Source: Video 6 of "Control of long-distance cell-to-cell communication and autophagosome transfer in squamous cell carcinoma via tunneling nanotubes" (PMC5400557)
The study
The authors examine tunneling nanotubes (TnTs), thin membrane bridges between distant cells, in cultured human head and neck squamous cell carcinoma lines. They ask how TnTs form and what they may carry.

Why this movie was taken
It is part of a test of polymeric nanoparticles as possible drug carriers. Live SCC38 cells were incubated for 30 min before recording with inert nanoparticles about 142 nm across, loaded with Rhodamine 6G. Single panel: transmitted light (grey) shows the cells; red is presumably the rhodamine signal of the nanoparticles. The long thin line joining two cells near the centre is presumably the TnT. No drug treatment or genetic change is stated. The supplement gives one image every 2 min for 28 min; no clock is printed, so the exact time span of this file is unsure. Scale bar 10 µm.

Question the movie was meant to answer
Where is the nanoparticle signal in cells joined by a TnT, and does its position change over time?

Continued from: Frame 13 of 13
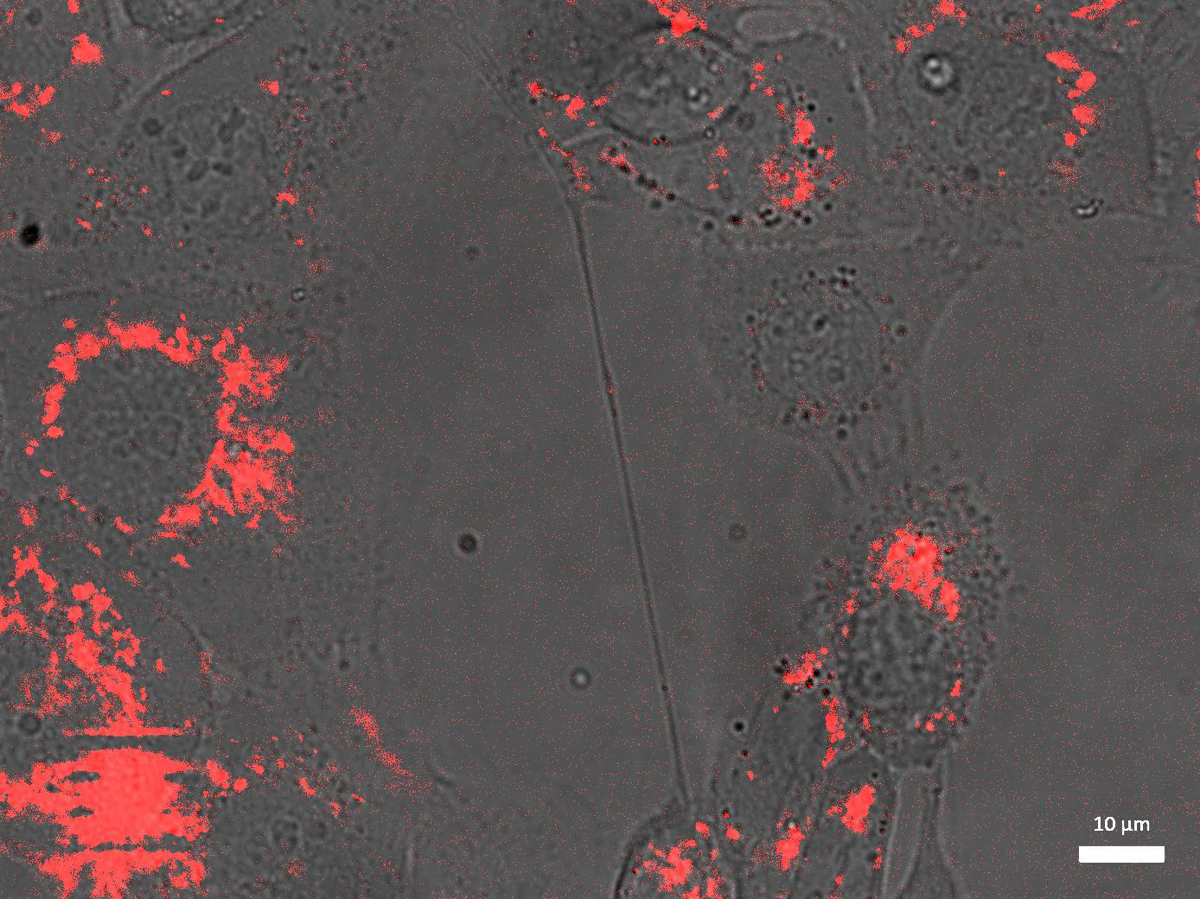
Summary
A tunneling nanotube bridges two SCC38 cells and moves labelled cargo slowly and one way, from the lower cell toward the upper. Times assume 2 min per frame. At 0 min three spots, one very faint, are already on the tube, so their loading was missed. They travel upward at about 1.2-1.5 µm per minute. The leading spot probably reaches the upper cell by about 18 min (frame 10), but it merges with that cell's own label. The lowest spot covers nearly 30 µm by 24 min. An unlabelled swelling leaves the tube's base at about 8-10 min (frames 5-6) and follows more slowly. Meanwhile the lower cell's edge withdraws about 9 µm, mostly in the first 10 min, lengthening the tube without reversing the cargo.

The spots share a direction but not one speed. From 0 to 18 min the gap between the lowest and middle spots grows from about 11 to 15 µm, in two phases (frames 3-4 and 6-10). The middle spot also gains slightly on the leading one, so neither a rigid core nor simple stretching explains everything. Yet all followed bodies slow together in frames 10-12 and speed up together by frame 13, pointing to a shared driver or to uneven frame timing. Perinuclear label declines unevenly, with focus, bleaching and detection all contributing.

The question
The movie answers this partly. Most rhodamine signal surrounds the nuclei in both connected cells, and a few spots lie on the nanotube between them (frame 1). Their position clearly changes: they advance toward the upper cell through frames 4, 8 and 10, and a trace on the lowest swelling is farther on in frame 13. Arrival of the leading spot is likely by frame 10, but entry into the cytoplasm is not shown. No labelled spot is seen leaving the lower cell. Because both cells were already labelled, and free Rhodamine 6G can stain mitochondria, the movie cannot establish that intact nanoparticles were transferred, or whether the spots lie inside the tube or on its surface; both routes occur in laryngeal carcinoma tubes [PMC4063716].

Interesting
1. The unlabelled swelling near the lower cell creeps at about 0.6 µm per minute (frames 6-13), half the lowest spot's speed. The tube may be driven by actin flow toward the upper cell, as in filopodia, where retrograde flow runs at 1-5 µm per minute and carries surface-bound virus at about 2 [PMC2518865]. There, however, particles on one filopodium share one speed, which these do not. Confidence is moderate for the speed difference, low for its cause. Photobleached marks on labelled actin and membrane would test flow; myosin II inhibition and nocodazole would separate drivers.

2. Labelled and unlabelled swellings share the tube, suggesting mixed cargo, although the unlabelled one could be a membrane bulge. Confidence is low. Lysosome, mitochondrial and lipid-droplet markers, then electron microscopy of the same tube, would identify them.

3. Perinuclear label begins partly thread-like and becomes patchy, while the left cell retains much more than the cell right of the tube. Leaked dye in mitochondria, with light-induced fragmentation, could explain this; in what is probably the same study's mitochondrial movie, labelled threads also break into rounded bodies during recording. Confidence is low because focus varies. Covalently labelled particles, a mitochondrial marker and z-stacks at reduced light would test it.

